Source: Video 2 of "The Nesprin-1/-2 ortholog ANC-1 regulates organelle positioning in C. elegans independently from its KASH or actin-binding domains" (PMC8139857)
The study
The authors use mutants and gene editing in living C. elegans to ask what ANC-1, a giant KASH protein related to mammalian Nesprin-1/-2, does in hyp7. Hyp7 is a giant syncytium with 139 nuclei that makes up most of the adult hypodermis (skin). ANC-1 was already known to affect the position of its nuclei.

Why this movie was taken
It shows the endoplasmic reticulum (ER) of hyp7 in a live young adult carrying the null mutation anc-1(e1873); a separate movie shows wild type. Green is GFP::KDEL, an ER marker expressed in hyp7 from a single-copy transgene (pwSi83). Single panel, spinning disc confocal, 100x objective. Images were captured every 0.2 s for 10 s; the printed clock runs from 0 to 9.8 s. The file has more frames than captured images, so some frames are repeats. The worm is alive and its body may move or bend during filming. Scale bar 10 µm.

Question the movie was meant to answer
How is the ER arranged in hyp7 of this mutant, and how do its parts behave relative to one another over several seconds?

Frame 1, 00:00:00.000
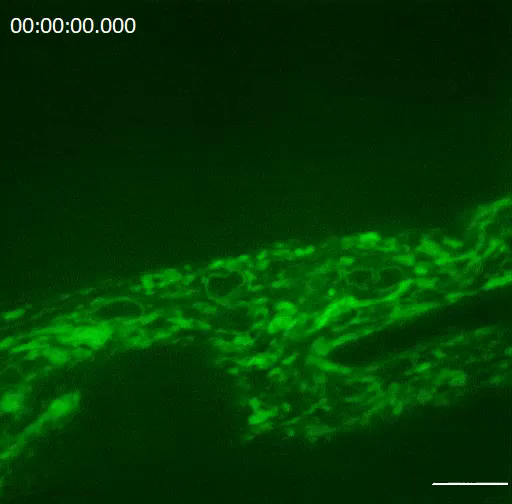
Hyp7 is one continuous cytoplasm beneath the cuticle, so its nuclei and ER have no cell borders between them to hold them in place as the worm bends. GFP::KDEL fills the ER lumen, which is continuous with the space between the two nuclear membranes, so the marker shows both the ER and the outlines of nuclei. ANC-1 is known to sit in the outer nuclear membrane, where its KASH domain pairs with the SUN protein UNC-84, and its huge cytoplasmic part helps keep nuclei in place. This null mutant lacks it, and the movie tests whether the ER also loses its positional support.

At the start, the ER is uneven: dense masses and thick strands lie beside short, scattered pieces and ER-poor gaps. Some pieces probably connect outside this thin optical section. Faint rims mark several nuclei, one oval, one rounder, and what look like two touching farther along the body, which would fit poor nuclear spacing. The long, tapered ER-free zone bordered by strands may be a neighbouring cell that lacks the transgene, perhaps seam, and the larger dark area may be tissue out of focus.

One frame cannot show whether this ER is loose. The test is whether its parts shift relative to one another and to the nuclei, or move together with the body.

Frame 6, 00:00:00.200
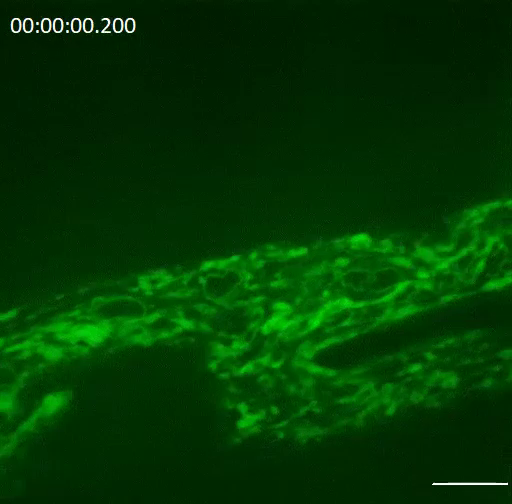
The worm's body moves and carries much of the hypodermis with it, but hyp7 contents do not all travel equally far. The ER-free wedge and the forked ER piece below it both slide about 2 µm in 0.2 s, toward the oval nucleus. That is roughly 10 µm/s, faster than motors usually pull ER, so muscle-driven bending is the likely force. Because the wedge, probably a neighbouring cell, moves with nearby ER, most of this shift is tissue movement.

The round nucleus and the touching pair move only about half a micron, and the oval nucleus barely moves, while a bright ER patch at the tissue edge beside the pair shifts over 1 µm. This could be ER slipping past nuclei without ANC-1, but uneven bending would also produce a gradient. ER pieces mostly keep their shapes, and strands sharpening at the far end probably reflect a focus change. One step cannot separate slippage from shear; a reversal of the body movement would help.

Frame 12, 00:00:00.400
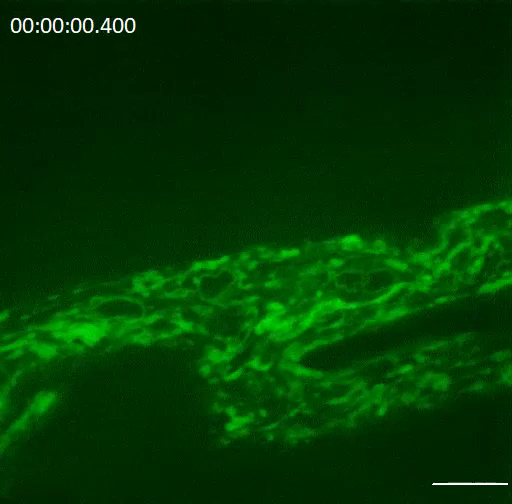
The body keeps bending the same way, and the strain inside hyp7 is again uneven. The ER-free wedge and the forked ER piece shift about another 2 µm, while the round nucleus and the touching pair, now moving faster than before, shift about 1 µm. The oval nucleus again stays nearly still.

Much of the ER close to each nucleus moves by similar amounts: the dense mass beside the oval nucleus barely shifts, and the edge patch near the pair moves only slightly more than the pair. This weakens the case for ER slipping freely past nuclei and favours shear or compression of the tissue, although ER and nuclei could also drift together in poorly anchored cytoplasm.

Between the round nucleus and the wedge, where neighbouring regions move at different rates, ER pieces change their arrangement and a slanting gap becomes clearer. They may be separating under strain, but a focus change could also reveal the gap. Without a reversal, elastic deformation and lost anchorage remain hard to separate.

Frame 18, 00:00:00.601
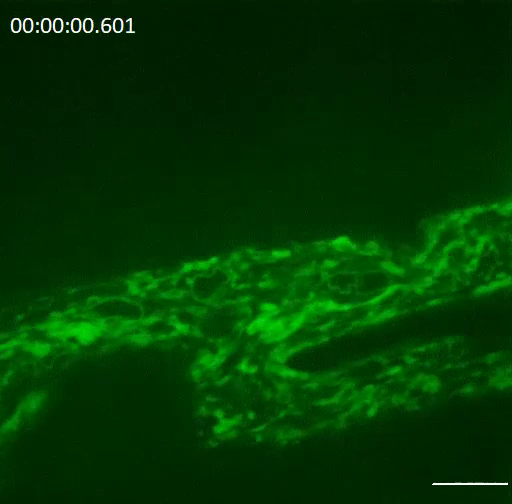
The body is still bending the same way, and hyp7 keeps deforming unevenly along its length. The ER-free wedge and the forked ER piece advance a little under 2 µm, the round nucleus and touching pair about 1 µm, and the oval nucleus only a few tenths, with its adjoining dense ER almost still. The round and oval nuclei therefore draw closer, as expected if this stretch of syncytium is being compressed or sheared.

ER and nuclei remain loosely matched: the edge patch outpaces the nearby pair by only a few tenths of a micron, and the long strand beside the pair keeps its shape. This again gives little sign of ER slipping freely past nuclei, though shared drift of poorly anchored cytoplasm remains possible.

The slanting gap is now less distinct and a short ER piece bordering it fades, while the rim of one nucleus in the pair sharpens. Changing focal depth probably explains much of this, weakening the earlier suggestion that ER pieces were separating there. The body has not yet reversed.

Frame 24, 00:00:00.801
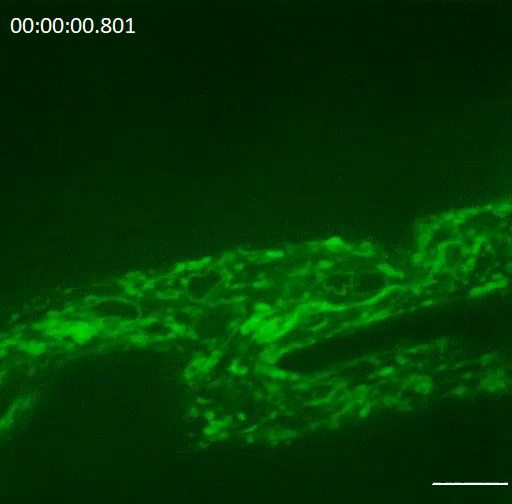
Hyp7 is still being carried the same way, but the body movement is slowing. The ER-free wedge and the forked ER piece advance about 1.3 µm, down from nearly 2 µm, and the round nucleus and neighbouring pair about 0.7 µm. The oval nucleus again shifts only a few tenths. ER and nuclei slow together, as expected if muscle-driven bending powers both. Freely sliding ER might have coasted past the nuclei, but in such a small, viscous system inertia is negligible, so slowing together does not prove anchorage.

The large ER mass between the pair and the wedge moves about 0.8 µm, closer to the nuclei than to the wedge, and keeps its shape. The strain therefore seems concentrated between this mass and the wedge, perhaps as shear near a cell border.

The supposed pair now shows a notched inner rim within a longer outline, so it could instead be one nucleus with a folded envelope. No reversal has occurred.

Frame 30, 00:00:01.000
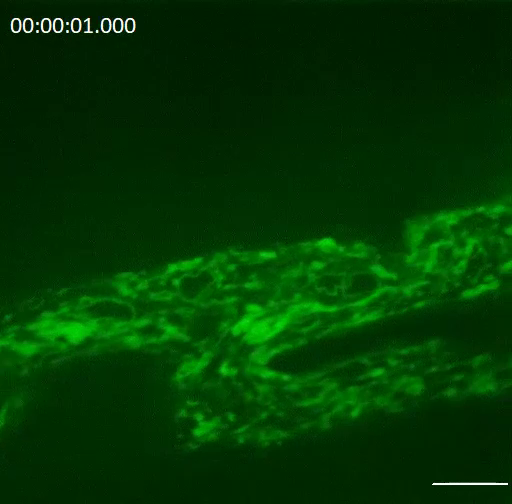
Hyp7 now moves more nearly as one piece, so the uneven strain of the earlier steps is no longer building up as quickly. The ER-free wedge again advances about 1.3 µm, while the round nucleus, the touching pair and the large ER mass speed up to about 1 µm. The oval nucleus, nearly still until now, shifts about 0.8 µm together with its dense ER. The previous slowdown was therefore not the end of the movement. The bending force has probably spread along the body to the stretch that lagged.

Because the oval nucleus and its ER start moving together, the earlier mismatch looks more like uneven tissue deformation than ER slipping past nuclei. The edge patch and the pair also stay within a few tenths of a micron of each other. Without a reversal, weak anchorage cannot be excluded.

Beside the notched rim, the farther compartment now has a clearer outline of its own, which again favours two touching nuclei over one folded nucleus, though focal depth may have changed.

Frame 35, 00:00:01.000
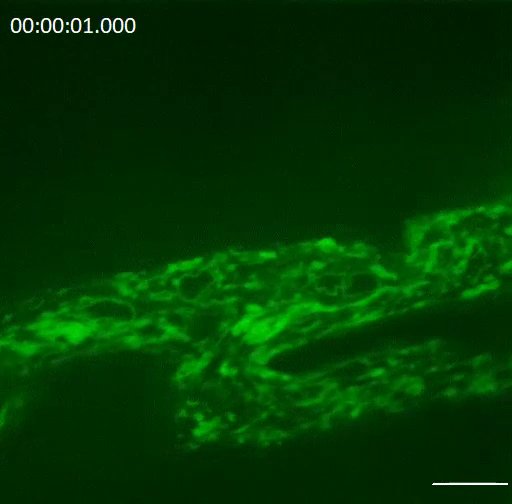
Hyp7 shows no new behaviour here, because the clock still reads 1.000 s and this is the same captured image repeated. The ER, the nuclear rims and the ER-free wedge hold the same positions because no biological time has passed, so this stillness does not mean that the bending has paused or that the ER has become anchored.

The ER's arrangement at this instant still varies along the syncytium. Beyond the touching nuclei, thick strands join into a coarse mesh, whereas below the wedge the GFP::KDEL signal breaks into short pieces. Those pieces may be truly fragmented ER or a network cut obliquely by the thin optical section. Whether ER slips past nuclei without ANC-1 remains open until the next captured image.

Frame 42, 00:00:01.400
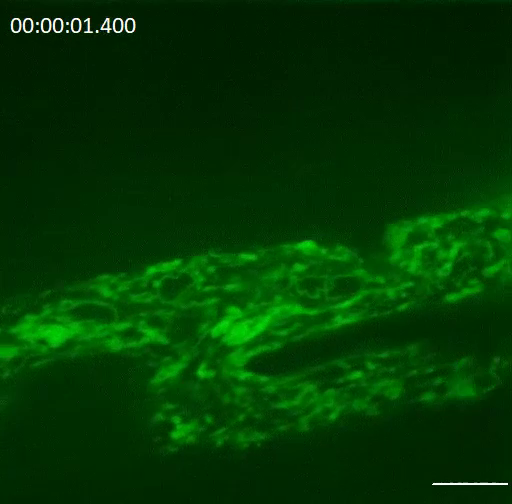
Hyp7 is now carried along almost as a unit, extending the more uniform movement seen at 1.0 s. Over 0.4 s, at a fairly steady pace, the oval nucleus, round nucleus and touching pair each travel about 2.2 to 2.6 µm. The dense ER beside the oval nucleus keeps up with it, the edge patch and the large ER mass move about 2.5 to 2.7 µm, and the ER-free wedge and the forked ER piece about 3 µm. The large mass and the wedge keep pace for the first 0.2 s, then the wedge gains only about 0.2 µm, so the shear earlier suggested between them has nearly stopped building up.

Organelles and the probable neighbouring cell moving together points to body movement, not ER flow. With so little strain, though, this is a weak test of anchorage: loose ER could also ride along.

A thin strand now shows more clearly between the large mass and the pieces flanking the slanting gap, so some apparently separate ER is probably connected. Fading of the strand at the pair's far end is more likely a focus change than ER loss.

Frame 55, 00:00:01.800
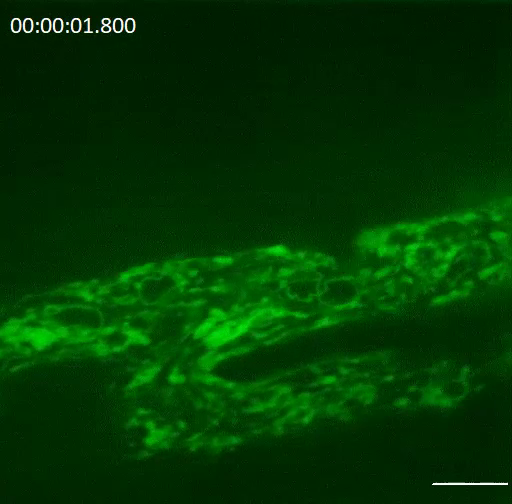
Hyp7 stops moving as a unit and its contents now travel at clearly different rates. Over 0.4 s the ER-free wedge moves about 4.2 µm, the edge patch 3.7 µm and the forked ER piece 3.4 µm. The round nucleus covers about 2.4 µm, the oval nucleus 2 µm, and the touching pair only about 0.5 to 1.2 µm. Most of the split comes in the second 0.2 s, when the wedge and edge patch speed up, the round nucleus and large ER mass slow, and the pair all but stops: the nucleus farther along the body already creeps back by about 0.4 µm.

The edge patch therefore outruns the nearby pair by about 2.5 to 3 µm, the largest ER–nucleus mismatch so far and unlike their earlier matched movement. Tissue on both flanks outpaces the middle, so a simple one-way shear fits poorly. Poorly anchored cytoplasm lagging behind the body wall is plausible, but the large ER mass lags with the nuclei, and bending with a focus change could exaggerate the mismatch.

The pair now shows two separate rims, one scalloped and one smooth, strongly supporting two touching nuclei.

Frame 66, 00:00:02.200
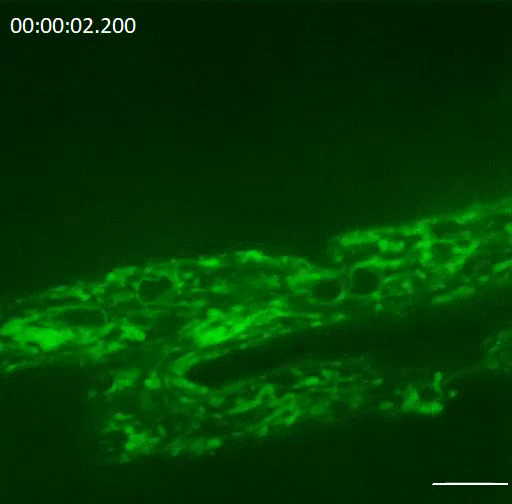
Hyp7's contents now move in opposite directions, the strongest sign so far of poorly anchored cytoplasm. Over 0.4 s the ER-free wedge, the forked ER piece and the edge patch continue about 3 to 3.5 µm the same way. Both touching nuclei now travel about 3 µm the other way, while the round nucleus advances only about 0.4 µm and the oval nucleus almost stops. The edge patch and the pair therefore slide past each other by about 6 µm.

ER is also mismatched with ER: the large mass follows the wedge by only about 0.5 µm, while the dense ER beside the oval nucleus drifts back by up to about 0.9 µm. Different ER pieces now border the pair. Bending probably squeezes loosely held cytoplasm past more firmly attached outer regions, consistent with loss of ANC-1, though body rotation could add to the effect.

My earlier preference for simple tissue shear now looks too strong. Fading of the pair's rims probably reflects changing depth.

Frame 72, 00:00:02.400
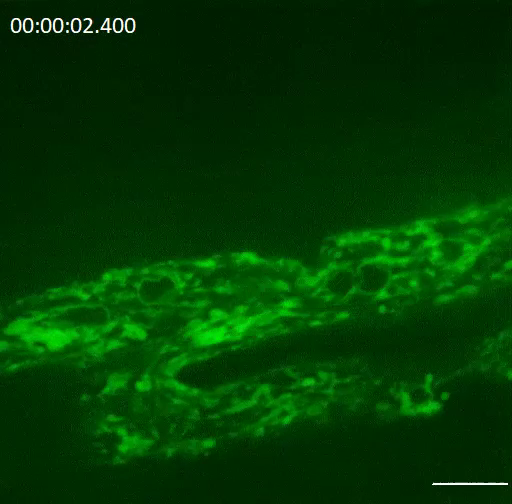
Hyp7's contents still slide in opposite directions, but more slowly. In 0.2 s the ER-free wedge moves about 1.2 µm onward, the forked ER piece 0.9 µm and the edge patch 0.7 µm, while the touching nuclei move 1 to 2 µm the other way. The round and oval nuclei creep back only a few tenths of a micron, and the large ER mass is almost still.

The strand capping the pair travels with those nuclei, although the edge patch just outside it goes the opposite way. Slippage therefore also occurs between ER layers, which would fit weak anchorage of the whole cytoplasm without ANC-1 better than nuclei simply sliding through fixed ER. Body rotation could still exaggerate it.

The pair's trailing nucleus moves farther than its partner, bringing their centres about 0.7 µm closer, probably under local compression. Both rims are clear again, supporting a depth change rather than loss of envelope signal. A sharper ring beyond them may be another nucleus or an ER mesh opening.

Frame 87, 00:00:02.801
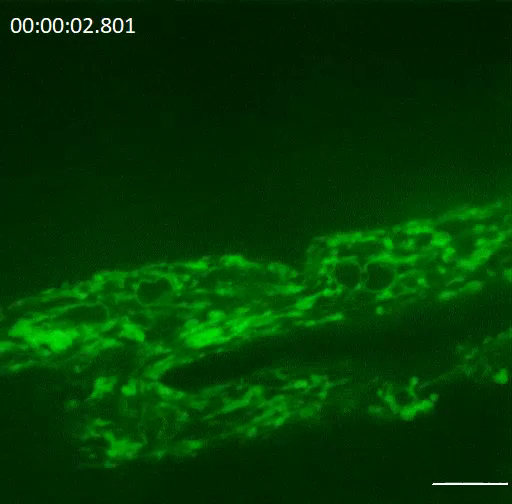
Hyp7's interior stops flowing backward, while its outer layers keep moving. In 0.4 s the ER-free wedge, the edge patch and the forked ER piece travel about 1.5 to 2 µm onward, at almost the pace they had before. The touching nuclei move about 1 µm the other way, mostly in the first half, then almost stop. The round nucleus drifts a few tenths of a micron with the wedge, the large ER mass follows by under 0.5 µm, and the oval nucleus and its dense ER barely shift. The pull on the outer layers has therefore not clearly eased; the interior's backflow has.

ER next to the pair keeps rearranging: a beaded strand now curves around the trailing nucleus, and the cleft separating it from the edge patch is deeper. The strand capping the pair now extends toward the edge patch, against the nuclei, so its earlier co-movement with them was probably temporary. Changing neighbours fit weakly anchored cytoplasm, although new depths may come into view. The ring beyond the pair is no longer closed, favouring a mesh opening, or a nucleus leaving focus.

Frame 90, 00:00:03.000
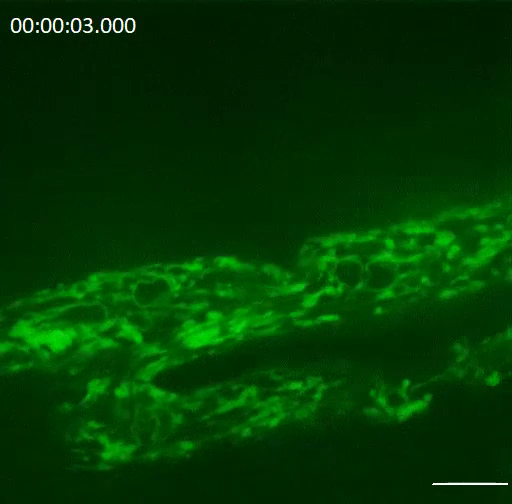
Hyp7's outer layers are still being pulled at a steady pace while its interior lags. In 0.2 s the ER-free wedge moves about 1 µm onward, much as in each of the two previous 0.2 s steps, and the edge patch and the forked ER piece about 0.8 to 0.9 µm. The round nucleus and the large ER mass follow by about 0.3 µm, and the oval nucleus with its dense ER by even less.

The touching nuclei stay nearly in place, edging a few tenths of a micron or less the opposite way, while the strand capping them extends about 1 µm toward the edge patch. ER just beyond the pair edges back with the nuclei, but pieces on their wedge side drift onward. This again suggests poorly anchored cytoplasm shearing between neighbouring layers, though tilting could add to it.

Below the wedge tip, a faint oval outline, possibly another nucleus, travels with its surrounding ER, so slippage is not uniform across the tissue.

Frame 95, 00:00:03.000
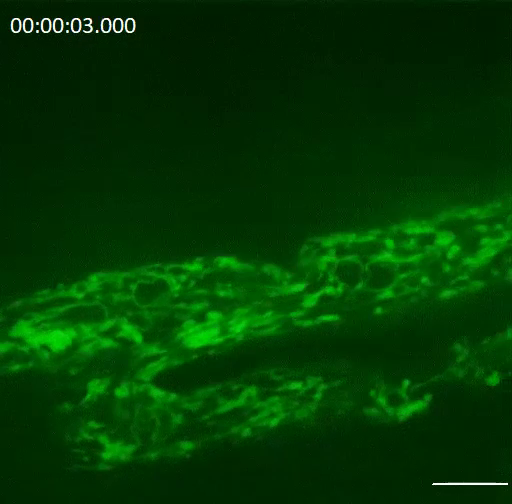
Hyp7 shows no new movement here, because the clock still reads 3.000 s and this is the same captured image repeated. The stillness therefore says nothing about whether the pull has eased or the ER has become anchored.

At this instant, the touching nuclei keep smooth, nearly circular rims, although the ER around them has sheared and changed neighbours. The so-called round nucleus is less regular: its outer-facing rim is indented, much as it was in the first images, so this dent is not clearly a product of the recent shear. Nuclei are probably stiff enough to be carried through the deforming cytoplasm with little further change of shape, and nuclei lacking ANC-1 are reported to be less rounded than normal (PMC8139855). Much of the ER beside the wedge lies in streaks parallel to its border, as shear along that border might produce, but some strands there were already elongated at the start, so the streaks alone are not evidence of lost anchorage.

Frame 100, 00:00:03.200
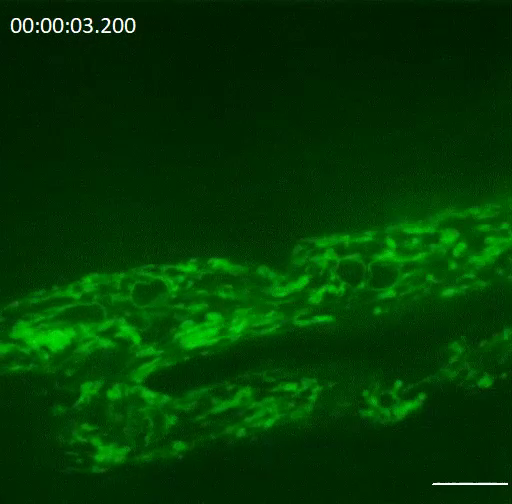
Hyp7 is still being sheared, with both flanks pulled along while the cytoplasm between them lags. In 0.2 s the ER-free wedge moves about 1.1 µm onward and the edge patch about 0.9 µm, so the pull has not eased. Outer-edge ER near the round nucleus travels about 0.6 µm the same way, yet that nucleus moves only about 0.3 µm and the large ER mass, lying between this edge and the wedge, even less.

Layers nearest the body wall are probably dragged by it, while the interior is poorly coupled without ANC-1, though tilting could contribute. The touching nuclei move about 0.3 µm backward, and bright ER pieces beyond them about twice as far, so ER and nuclei share this reverse drift instead of nuclei moving alone.

The cleft between edge patch and round-nucleus region persists as nearby strands rearrange. The possible nucleus below the wedge tip loses its clear outline, probably by leaving focus, so its identity remains uncertain.

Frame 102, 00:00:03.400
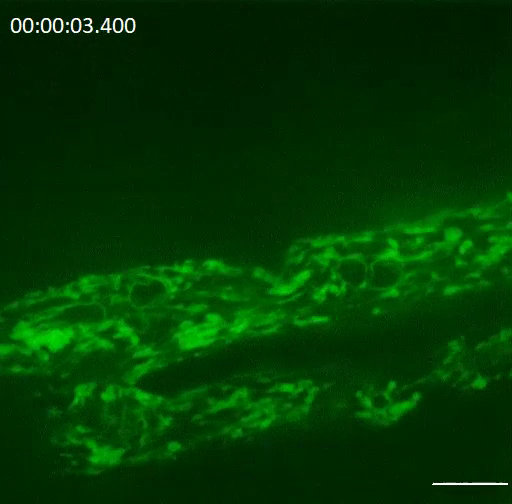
Hyp7 is still shearing, but the pull on its outer layers begins to ease. In 0.2 s the ER-free wedge moves about 0.8 µm onward, and the edge patch and the forked ER piece about 0.65 µm, each roughly a quarter to a third less than in the step before. Outer-edge ER near the round nucleus moves 0.3 to 0.5 µm, the round nucleus about 0.2 µm, and the oval nucleus hardly shifts. Meanwhile, the touching nuclei drift back 0.2 to 0.3 µm and ER lumps beyond them about 0.5 µm, so the reverse flow again carries ER as well as nuclei.

Coupling to the wedge differs along its border. ER capping its tip advances almost as far as the tip, and the strand just ahead about half as far, as if being pushed. The large ER mass along its flank stays almost still while the wedge slides past. This fits weakly held interior cytoplasm that moves mainly when pushed, although tilting could still contribute. A small ER ring beyond the round nucleus blurs into a streak, through shear or a focus change.

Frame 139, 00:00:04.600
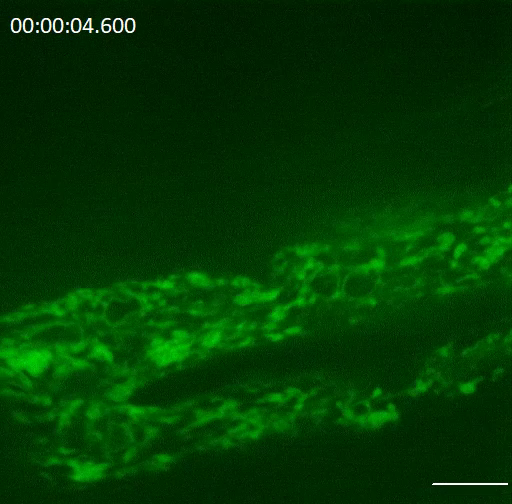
Hyp7's layers travel together again for a while, then part as the flank turns back first. Sliding slows around 3.6 s, when the wedge moves only about 0.4 µm and the touching nuclei end their backward drift. From about 3.8 to 4.4 s nearly everything moves the old way at similar rates, so that between 3.4 and 4.4 s the ER-free wedge, edge patch, forked ER piece and all the marked nuclei cover about 2 to 3 µm and the large ER mass about 3.5 µm. The interior thus recovers at most about 1 µm of its earlier lag.

In the last 0.2 s the wedge and forked piece reverse by about 0.5 to 0.9 µm and the edge patch by about 0.2 µm, while the touching nuclei and the large mass continue the old way by 0.5 to 0.9 µm. Nearly everything also shifts sideways by about 1 µm and blurs, so body movement and a depth change contribute.

Nuclei and nearby ER keep almost constant spacing through this shared movement, so ANC-1 loss has not left each organelle drifting independently. My view that the interior moves mainly when pushed by the wedge looks too narrow, because it now keeps pace with the wedge or slightly outruns it.

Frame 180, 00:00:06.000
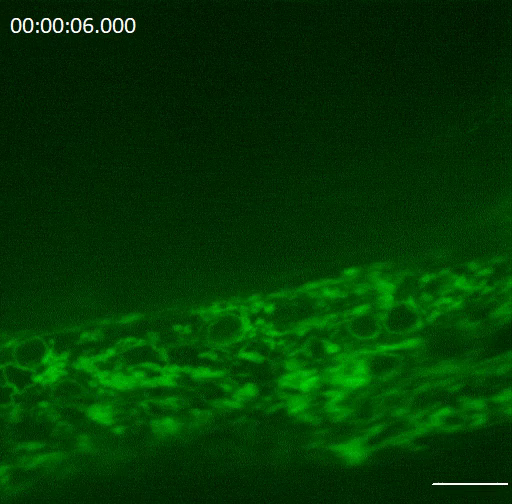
The body reverses, giving the test these notes were waiting for, and hyp7's interior again lags behind its outer layers. After 4.6 s the ER-free wedge and the forked ER piece, already turning, speed up quickly, and the forked piece covers about 35 µm by 6.0 s, reaching roughly 30 µm/s, far beyond usual motor transport. One of the touching nuclei keeps going the old way by about 2 µm until 5.0 s, while its partner goes about 0.5 µm and halts. Both then return, for a net gain of only about 5 to 6 µm. The oval and round nuclei travel about 12 to 13 µm and the large ER mass about 17 µm. The slip is fastest near 5.2 s, when the forked piece outruns the pair by over 4 µm in 0.2 s.

Reversal partly undoes the wedge's earlier lead, so elastic shear still contributes. However, the delayed turn and the size of the slip favour cytoplasm weakly held without ANC-1, though body rotation could add to it. The round nucleus and the pair end about 8 µm closer, so the nearly constant spacing I stressed at 4.6 s does not last. The pair itself stays together with smooth rims. More closely packed rims enter near the oval nucleus, probably another nuclear cluster.

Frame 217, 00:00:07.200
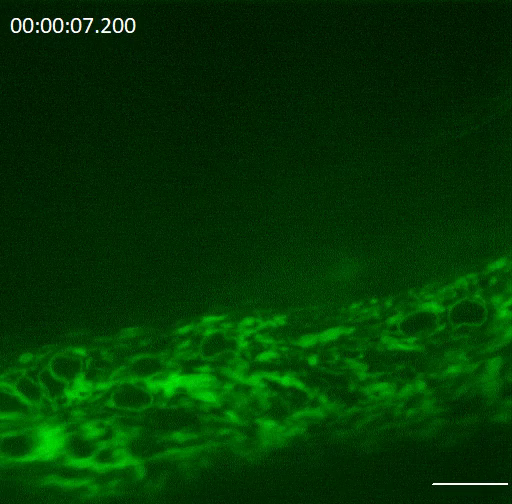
Hyp7 keeps shearing on the return stroke, and its interior stops well before the lower flank. The forked ER piece covers about 11 µm in the first 0.4 s, while the touching pair moves only about 4 µm. By 7.0 s the pair has nearly halted, yet in the final 0.2 s a dense ER mass and adjoining probable nuclei in the lower flank advance over 3 µm, moving together.

Nuclear spacing is strikingly unstable: the round nucleus ends about 1 µm back and the oval nucleus less than 1 µm ahead, while the pair gains 7–9 µm and the nearest rim of the cluster nearly 5 µm. The dense ER beneath the oval nucleus, which used to travel with it, now slides about 7 µm past it, gathering into a bright bar, so nucleus and neighbouring ER are not firmly tied. The round nucleus and the pair regain the roughly 8 µm they lost by 6.0 s, so that approach was reversible, and elastic strain deserves more weight. The pair also opens by about 1.5 µm, so its nuclei were in contact but not firmly attached, and the farther one now shows a distinct notch in its rim. Layers of ER and nuclei sliding as groups fit poorly anchored cytoplasm without ANC-1, although body rotation and focus could contribute. Several crowded rims beside the oval nucleus strengthen the case for nuclear clustering.

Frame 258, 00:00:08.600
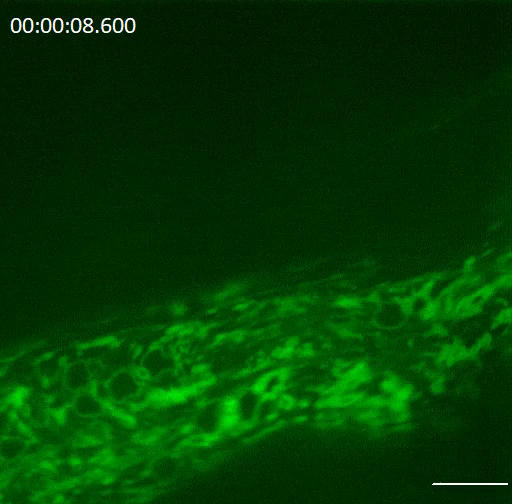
The opposed sliding in hyp7 again reaches a very large scale, with the lower flank streaming past an interior that stalls and then retreats. The dense ER mass in that flank travels about 24 µm in 1.4 s, fastest until 8.0 s, while the bright ER bar near the oval nucleus ends close to where it began. ER that trailed the bar by almost 20 µm now lies ahead of it. Such speed points to muscle-driven bending, not motor transport.

The touching pair first drifts back slightly, then retreats much faster after 8.0 s. Its farther nucleus is about 5 µm back by 8.2 s and about 10 µm back by 8.6 s, when its partner can no longer be followed. Its notch fades and its outline becomes rounder on the way. The bar creeps forward until 8.0 s, then also turns back. Nuclei flanking the dense mass travel with it, so ER and nuclei again slide as groups. So large a slip makes my recent emphasis on elastic strain look too strong and fits poorly anchored cytoplasm without ANC-1, although body rotation could exaggerate it.

Several rims now crowd beside the bar, probably because the round and oval nuclei retreat about 8 and 3 µm toward the existing cluster, though changing depth makes their identities uncertain.

